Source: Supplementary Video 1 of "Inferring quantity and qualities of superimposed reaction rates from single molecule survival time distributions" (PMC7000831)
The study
The authors develop an analysis method that works out dissociation rates from how long single fluorescent molecules stay visible, allowing for photobleaching. They apply it to the transcription factor CDX2 binding chromatin in living mouse NIH3T3 cells.

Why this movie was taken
It is an example of the raw single-molecule data. Cells carry a doxycycline-inducible Halo-CDX2 fusion, labelled very sparsely with the red dye SiR so that single molecules can appear as bright spots. One channel, shown in grey; inclined 638 nm laser illumination, 50 ms camera exposure, 37 °C. The study used four time-lapse conditions, with frame intervals including 0.05, 5 and 9 s; the text does not say which one this file shows, so its frame interval is unknown. The white outline is not explained (probably the edge of the nucleus), and the length of the white scale bar is not given. A spot that disappears may mean that the molecule has left its site or that its dye has bleached.

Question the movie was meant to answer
Where do single labelled CDX2 molecules appear, do they stay in place or move, and how long does each remain visible?

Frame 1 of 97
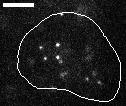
CDX2 is a homeodomain transcription factor that finds its sites by diffusing through the nucleus, touching DNA briefly and often, and staying longer where its homeodomain fits an AT-rich motif. In other mammalian-cell work, brief or nonspecific contacts last from about 0.2 s to nearly 2 s, with a tail of several seconds, so they overlap with specific binding (PMC4507003); CREB, for example, showed short holds of about 0.3 s and long ones of about 3 s (PMC4454023). NIH3T3 fibroblasts make the Halo-CDX2 fusion here from a doxycycline-inducible gene, and so few copies carry SiR that most of the CDX2 is invisible. The experiment asks how long each labelled molecule holds its place before it dissociates or its dye bleaches.

At this moment several CDX2 molecules appear to be held on chromatin: about six compact spots lie inside the outline, probably the nuclear edge, four grouped in one half of the nucleus and two dimmer ones toward the opposite, narrower end. A freely diffusing protein would smear over many spot widths during a 50 ms exposure, so a compact spot implies near-immobility for at least that long. The fainter, broader patches, including one beside a bright spot, are probably molecules out of focus or moving during the exposure. Unequal brightness probably reflects depth and illumination, though two molecules could share a spot. One frame cannot show residence time.

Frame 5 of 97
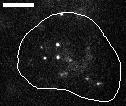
Three CDX2 molecules keep their hold on chromatin throughout: the two brightest and the one beside them stay compact within about a spot width, as expected for proteins riding on slowly jiggling chromatin. Residence in seconds cannot be given without the frame interval.

The fourth molecule of that group dims over several frames but remains faintly visible. A single dye normally bleaches in one step, so drift out of focus is more likely than bleaching. Near the narrow end, one molecule stays put while its neighbour blurs into a weak patch, then sharpens again slightly displaced. It may have left and regained focus, or briefly let go and rebound; a different molecule binding nearby is also possible.

The broad patch in the lower middle persists with two lobes, so it is probably one or two bound molecules out of focus rather than free ones. The weak patch beside a bright molecule has gone from its first position; a faint spot now lies farther off, but identity cannot be traced.

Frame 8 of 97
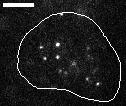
CDX2 remains bound at the same few chromatin sites: the three bright molecules keep their places, and both molecules near the narrow end now stay compact, as expected for bound protein.

The fourth molecule of the bright group, nearly lost earlier, regains brightness over about two frames at the same site. This supports the view that it never bleached. Its close neighbours did not dim with it, so a shift of the whole focal plane is unlikely; local chromatin motion in depth or a fluctuation of the SiR dye is more plausible, though replacement by another molecule at that site cannot be excluded. Such dips matter, because tracking could mistake one for dissociation.

The two-lobed patch separates into two faint spots as one lobe shifts by about a spot width, so it is probably two molecules on separately moving chromatin. The blurred signal near the middle shifts once, then lingers, suggesting a loosely confined or out-of-focus molecule rather than a free one, if it is the same molecule.

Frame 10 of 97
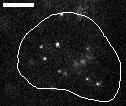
One CDX2 molecule in the group of four, the one beside the brightest spot, loses its signal: it stays at its site but dims, then falls to background one frame later. Its three neighbours remain compact, so a general loss of focus is unlikely. It may have dissociated, after which fast diffusion would spread its light too thinly to see, or its SiR dye may have bleached. Either event partway through an exposure could leave one dim frame, so this trace cannot separate them. The earlier recovery of a neighbour also warns that the signal could return.

Toward the opposite side, a small, dim spot stands out more clearly, but weak light has marked the same place since frame 1. It is therefore probably a CDX2 molecule already held on chromatin and slightly out of focus, rather than a new arrival. The hazy patches nearer the centre shift and spread without becoming compact, as expected for mobile or out-of-focus CDX2; none can be linked to the lost molecule. The pair near the narrow end and the faint pair in the lower middle stay in place.

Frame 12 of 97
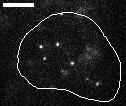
A CDX2 molecule becomes held on chromatin near the middle of the nucleus: a weak spot appears in one frame and is bright and compact at the same place in the next. Binding partway through the first exposure would give this dim-then-bright onset, but so would chromatin carrying an already bound molecule into focus. The second fits the haze seen about a spot width away just before, if that was the same molecule. So part of the haze I described as never becoming compact may have been this molecule.

Toward the opposite side, a patch that had condensed spreads into broad haze, probably CDX2 moving on or leaving focus, while the dim spot above it keeps its place within the haze and so is probably still bound. One molecule near the narrow end fades in place while its neighbour holds, and the upper outer molecule of the bright group brightens. These opposite changes argue against a shift of the whole focal plane. The molecule lost earlier beside the brightest spot has not returned, which leaves dissociation and bleaching both open.

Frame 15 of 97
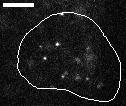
The CDX2 molecule in the middle of the nucleus loses its hold on chromatin. It was compact through frame 13, then in the next frame only a broad smear lay at and beside its site, and a frame later a similar patch lay about two spot widths away. Bleaching would leave nothing behind, so release into slower, confined motion is the likelier reading, if this is the same molecule. Free diffusion would carry it out of view within milliseconds to seconds, so the trail also hints at a short frame interval.

The outer molecule near the narrow end also blurs over two frames, by release or defocus. Its neighbour recovers in place, so its earlier fade was only a dip. The upper outer molecule of the bright group dims stepwise at its site, while the one below it brightens.

In the lower middle, the pair blurs together, then one compact spot sharpens slightly displaced, as rebinding, a new arrival or refocusing would give. A fresh hazy patch nearby remains unbound or out of focus.

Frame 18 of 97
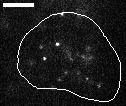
One CDX2 molecule of the lower-middle pair leaves its site after frame 16. A weaker spot then appears just over a spot width away and holds that new place for two frames. A single step followed by a pause suits brief release and rebinding nearby, but a second molecule could have bound as the first left or bleached. Its partner blurs and then sharpens where it was, so the pair did not move together, as it would if the nucleus had drifted.

Near the brightest bound molecule, a broken smear appears abruptly, then spreads into a fainter trail toward the middle. This is probably CDX2 moving during the exposure, perhaps with repeated short contacts, though several out-of-focus molecules could look the same. The hazy patch beside the pair brightens, then fades without becoming firmly compact.

The outer narrow-end molecule tightens again, but about a spot width from its earlier place, elongated, and at about half its earlier brightness. Chromatin shifting in depth and sideways would explain this, as would a short hop or replacement by another molecule. The two brightest molecules remaining stay bound, the upper one despite a one-frame dip.

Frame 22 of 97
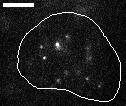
A mobile CDX2 molecule probably slows, pauses for one exposure and moves on, as expected of a transcription factor sampling DNA by brief contacts. The trail beside the brightest bound molecule gathers into a broad patch, then in frame 20 into a bright core with a halo. A frame later that place is empty, and a smear touches the near side of the brightest molecule before shifting around it. If this is one molecule, it did not bleach when the core vanished, but several molecules passing through focus could look the same.

In frame 22 a small, compact spot with a faint tail appears on the far side, toward the broad end. It could be a new arrival binding or moving into focus; one frame cannot show stable binding.

The brightest molecule holds its place throughout. In the lower middle, the molecule that had stepped to a new site nearly fades, then returns slightly displaced, so dimming again did not reliably mark dissociation. The outer narrow-end molecule blurs and resharpens, still favouring defocus.

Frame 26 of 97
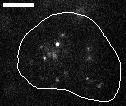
A mobile CDX2 molecule probably keeps searching the chromatin between the bound ones without settling. The haze touching the brightest molecule in frame 22 separates from it, fades, reappears on its other side and by frame 26 spreads into two lobes reaching toward the lower bound molecule. It never sharpens, and it wanders several spot widths while its bound neighbours hold still, so a molecule on defocused chromatin is less likely. If this is one molecule, its staying nearby over consecutive frames again favours a short frame interval and slow or often-interrupted diffusion; the two lobes could also be two molecules.

The newcomer toward the broad end holds its place for four frames despite blurring, which supports binding, then lies about a spot width away in frame 26, from a short hop, chromatin motion or replacement.

The upper outer molecule of the bright group dims to about half in frame 26, but its earlier dips reversed, so loss cannot be called. The far-side haze shows two dim spots at places where weak light has lain since the start, so these are more likely bound molecules out of focus than new arrivals. The outer narrow-end molecule sharpens once, then smears again.

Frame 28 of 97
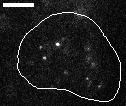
The mobile CDX2 molecule probably ends its visible search near the lower bound molecule of the bright group. The two-lobed haze draws in and touches that molecule in frame 27, then disappears in frame 28, while the bound molecule keeps its place. The mobile molecule could have diffused away, left focus or bleached; nothing here shows it binding.

The upper outer molecule stays at its site and recovers only a little, so its dip was not dissociation, but it has not regained its earlier brightness.

In the lower middle, one of the pair drops to near background after frame 26. Its partner sharpens for one frame and then blurs, which argues against a common shift of focus, but release, bleaching and a further dip all remain possible.

The newcomer above the brightest molecule blurs out in frame 27, and a weak spot returns about a spot width away, which weakens the case for stable binding. On the far side, the two dim spots blur without leaving their places and a third patch emerges nearby, probably CDX2 moving or out of focus. The outer narrow-end molecule stays tighter for two frames.

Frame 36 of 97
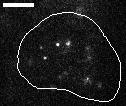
A mobile CDX2 molecule probably slows onto chromatin beside the brightest bound molecule. Haze surrounds that molecule in frame 29, lies beside it and shifts for several frames, then in frame 36 gives way to a bright, two-lobed core. Slowing would concentrate the same light into fewer pixels; movement into focus or a second molecule arriving could do likewise, and one exposure cannot establish binding. My earlier suggestion that the visible search had ended now looks premature, if this is the same molecule.

A second signal appears against the lower bound molecule in frame 32, stretches into a tail toward the nuclear middle in frame 33 and is gone by frame 35, while the bound molecule remains. Because haze lies near the brightest molecule in frame 32 too, at least two mobile molecules are probably present.

A further visitor reaches the narrow end. A smear lies between the pair there in frame 32, haze touches the inner molecule in frame 33, a bright compact signal covers its site for frame 34 only, and haze surrounds it again to frame 36. This suits one molecule pausing for one exposure beside a bound one that stays put.

In the lower middle, the missing spot returns near its former place by frame 31, favouring a reversible dip, though replacement is possible.

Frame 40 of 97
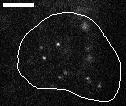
The CDX2 signal beside the brightest molecule was only a brief stop: its bright, two-lobed core lasts one exposure and is replaced in frame 37 by weak, spread-out light just beyond its site, then by faint patches in frame 38. Complete bleaching would leave no light from that molecule, so release from a short DNA contact is likelier than bleaching if this is the same molecule. My suggestion that it was slowing onto chromatin therefore holds for one frame at most.

Beside the inner narrow-end molecule, the haze clears to leave a second spot in frame 38, which fades to a faint tail. A weak tail lay at the same place in frame 31, so this may be a bound, out-of-focus neighbour sharpening briefly, or the visitor pausing there. The bound molecule resharpens at its site.

In frame 40 a broad patch appears near the nuclear edge, probably mobile or out-of-focus CDX2 of unknown origin. A spot outside the outline in frame 37 weakens and is gone by frame 39; it could be extranuclear CDX2 or stray dye. The three remaining molecules of the bright group, and the lower-middle pair, stay in place.

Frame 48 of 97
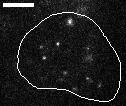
A CDX2 molecule probably slows near the broad-end edge of the nucleus: faint, spread-out haze in frames 46 and 47 gives way in frame 48 to a bright core with a halo, slightly closer to the edge. Braking on DNA would concentrate the light this way, but the gathered light is about three times that of the haze, so movement into focus or a second arrival may be needed too, and one exposure cannot establish binding. The patch near that edge in frame 40 weakened and was gone by frame 43, so I cannot say this is the same molecule.

The brightest bound molecule flares by about half in frames 43 and 46 and falls back each time, without a separate spot beside it. A change in depth or a fluctuation of its SiR dye explains this at least as well as a brief visitor.

In the lower middle, one of the pair drops to weak haze in frame 48 while its partner holds; its earlier dips reversed, so loss is uncertain. The far-side patch and the tail beside the inner narrow-end molecule stay in place, so both now look more like out-of-focus bound CDX2 than passing molecules.

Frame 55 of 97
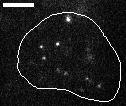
CDX2 near the broad-end edge now behaves like a held molecule: the signal that condensed in frame 48 stays almost in place through frame 54, then shifts by about half its width toward the edge in frame 55. That supports the slowing I suggested, but the signal remains wider and brighter than the other bound molecules and turns lobed in frame 54. Defocus alone would widen and dim a single dye, so two or more neighbouring molecules, or a labelled cluster, are plausible. It could also lie above or below the nucleus.

The upper outer molecule of the bright group fades almost to background in frame 51, then is sharp at its site from frame 53, another reversible dip rather than dissociation.

In the lower middle, a weak spot below the steady partner is gone by frame 53, while another appears on the partner's opposite side and holds for three frames. Release and rebinding would explain this, but at this distance an independent arrival is equally plausible.

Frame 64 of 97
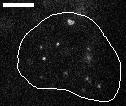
The bright body near the broad-end edge moves too much for CDX2 held on chromatin. It jumps about a spot width sideways in frame 59, holds there for three frames, is back at its former place in frame 62, and in frame 64 opens into a curved, hollow patch, while the bound molecules barely move. I therefore withdraw my reading of it as a held molecule. A labelled cluster or dye-carrying vesicle above or below the nucleus is possible, but its light is only about two to three times that of a bound molecule, so a single molecule in stronger illumination or hopping between neighbouring places remains open. The hollow shape could come from defocus or from movement within the exposure.

The long-bound brightest CDX2 molecule dims abruptly in frame 58 and only partly recovers, staying at its site. One of two dyes at that site bleaching, or a change in depth, could do this, but the molecule has not left.

In the lower middle, the newer spot sharpens in frame 58, weakens in frame 59 and is gone by frame 61 while its partner holds, so it probably dissociated, bleached or left focus. The upper outer molecule dims in place again. Below the narrow-end pair, close to the nuclear edge, a faint spot gathers by frame 63, perhaps another molecule binding or entering focus.

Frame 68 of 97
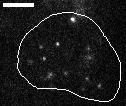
The bright body near the broad-end edge hops again. Its hollow shape lasts one exposure, and from frame 65 it is compact about a spot width to one side of where it lay before, then creeps about half its width or more closer to the edge by frame 68. The hollow patch spanned the old and new places, so movement during that exposure is likelier than defocus and argues against a lasting ring structure. It is brighter than any bound molecule now in view; a small cluster, a vesicle or one brightly lit molecule could all behave this way.

Between the bright group and the steady lower-middle molecule, a second CDX2 signal gathers. Faint haze in frame 65 lingers for two frames, then brightens into a two-lobed patch with a tail in frame 68. This suggests CDX2 slowing on chromatin or rising into focus. A dim spot farther out fades as the haze appears, so one molecule may have moved, but identity cannot be traced.

The bright group stays bound; the lower molecule's dimming in frame 68 is only one frame. The inner narrow-end molecule smears in frame 66 and resharpens in place.

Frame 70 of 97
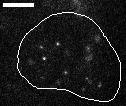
The bright body near the broad-end edge vanishes within one frame: it is intense in frame 68, with no clear spot in frames 69 and 70. The bound CDX2 molecules stay visible, so this is not a general loss of light or focus. Several dyes would rarely bleach together, so a cluster or vesicle would have to move quickly out of focus. A single dye could instead bleach in one step or leave with its protein, so this loss weakens my confidence in the multi-dye reading.

The two-lobed CDX2 signal beneath the bright group is also gone by frame 69, so its apparent slowing was brief at most. Weak patches lie farther toward the lower edge in frame 70, possibly the same molecule moving away. Another diffuse patch emerges near the far-side edge, probably mobile or out-of-focus CDX2.

The lower molecule of the bright group regains brightness at its site, making its dimming another reversible dip. The steady lower-middle molecule blurs in frame 69 and resharpens in place.

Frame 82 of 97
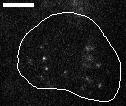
One of the longest-held CDX2 molecules, the inner upper one of the bright group that I have called the brightest, loses its signal. It is at its most intense for many frames in frame 77, at background in frame 78 and has not returned by frame 82. Its neighbours stay visible, so focus was not lost generally. Abrupt loss without preceding dimming fits single-step bleaching, but dissociation followed by fast diffusion would look the same. Its brightening between frames 70 and 77, back to its original level, also weakens my suggestion that a second dye had bleached in frame 58; a change in depth fits better.

Meanwhile, a compact CDX2 spot appears below the lower bound molecule in frame 81 and lies slightly farther away in frame 82, probably a new binding event or arrival in focus. Another emerges from haze on the far side by frame 78, sharpens by frame 80 and weakens by frame 82, shifting about a spot width each time, so its hold looks loose if it is one molecule.

The steady lower-middle molecule blurs and resharpens near its site. The upper outer one dims in frame 82, which its history of dips leaves open.

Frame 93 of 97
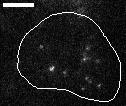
The lower bound molecule of the bright group, the other long-held bright CDX2, loses its signal. It is intense in frame 84, at about half brightness at the same site in frame 85, absent in frame 86, and has not returned by frame 93. Its neighbours stay visible, so this was not a general loss of light or focus. The one half-bright frame fits a single abrupt event partway through an exposure, as for the first molecule lost; bleaching and dissociation would look the same. The upper outer molecule recovers at its site, making its dip in frame 82 reversible.

The compact spot that appeared below it shifts a little farther away and is gone by frame 84, so its hold was brief. A weak patch farther down in frame 84 sharpens for frames 85 to 87, dims, and gives way to haze in frames 90 and 91. A bright, two-lobed signal then lies nearer the steady lower-middle molecule in frame 93. One molecule repeatedly binding and releasing could do this, as could successive arrivals.

On the far side, one spot flares in frame 84 and is gone by frame 86. Two others persist, the upper almost in place, suggesting chromatin-held CDX2; the lower shifts more.

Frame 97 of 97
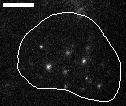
Two CDX2 molecules now look held on chromatin, one more firmly than the other. The lower far-side molecule, which I said shifted more, tightens from frame 94 and stays bright almost in place, with slight elongation in frame 97, so probable binding now has better support. The bright two-lobed signal persists for all five frames, compact in 94 and 96 but wandering up to about a spot width, so it is loosely held, on mobile chromatin, or two molecules.

Haze beside the far-side molecule is gone by frame 95, when a diffuse patch appears in the nuclear middle, almost vanishes, then gathers again nearby in frame 97. This is probably mobile CDX2, though not necessarily one molecule. The upper far-side molecule, at one place since the start, fades in frame 97, too late to call a loss.

The upper outer, inner narrow-end and steady lower-middle molecules still mark their sites, while the three brightest spots of frame 1 never returned. The movie thus shows both long and brief holds, but not durations in seconds or whether losses were bleaching.

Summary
CDX2 searches the nucleus by diffusion and brief DNA contacts, and stays longer at sites that fit its homeodomain. Sparse SiR labelling shows only a few of these molecules. In frame 1 about six looked chromatin-held, four of them grouped together. One of the four was lost by frame 10. The two brightest that remained kept their sites until frames 77 and 85, and were gone by 78 and 86. The upper outer molecule, the inner narrow-end one and a dim far-side one marked the same sites throughout, with dips and blurring. The outer narrow-end signal shifted about a spot width and lost about half its brightness near frame 14, then stayed.

Other CDX2 signals were brief or mobile. A mid-nuclear molecule was compact in frames 12–13, then smeared. Haze wandered among the bound molecules in frames 18–27; bright signals lasted only frame 34 at the inner narrow-end site and frame 36 beside the brightest molecule. An intense body near the broad-end edge, hopping and probably not a single chromatin-bound CDX2, was present from frame 48 to 68 and gone in 69. New compact signals held in frames 93–97. Together this fits a mixture of long and short holds.

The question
The movie answers this partly. Labelled CDX2 appears at scattered nuclear sites, mostly away from the edge. Some molecules stay in place (frames 1, 15, 36 and 64), typically shifting only about a tenth of a spot width per frame, while others smear or shift (14–15, 22–27). Visibility ranges from one or two frames (12–13, 36) to 77, 85 and, at dimmer sites, almost the whole movie. These long values are minimum times, because the molecules were already visible in frame 1, and they assume the same molecule throughout. Bound molecules step about three times farther per frame in the paper's second movie, so the interval here is probably the shorter of the two, and haze lingering from frame to frame points the same way. At 0.05 s, 77 frames would last about 4 s, but this interval is not confirmed; at 9 s they would span over 11 min. Dissociation and bleaching cannot be separated here; that needs many molecules and several intervals.

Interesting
First, the upper outer molecule repeatedly dimmed to about half and recovered at one site (frames 3–7, 15–19), and almost vanished once, in frame 51. Chromatin motion in depth, SiR fluctuation or exchange at a favoured site could explain this. I am confident of the dips, not the cause. Two-plane imaging, fixed cells and two-colour labelling would separate these.

Second, the body near the broad-end edge hopped about a spot width several times, looked hollow in frame 64 between two of its positions, and vanished between 68 and 69. Its light was only about two to three times that of a bound molecule and went in one step, so a vesicle, a small cluster or one brightly lit molecule are all open. My confidence is low. A membrane or lysosome marker, z-stacks and a dye-only control would test it.

Third, two weak signals lay at nearly fixed places on the far side from frame 1, the upper one compact enough to follow to frame 96. The haze there is therefore probably bound molecules lying out of focus, with mobile CDX2 passing at times; local retention of CDX2 is a guess. Mapping many molecules against a chromatin marker, with a DNA-binding mutant, would help.

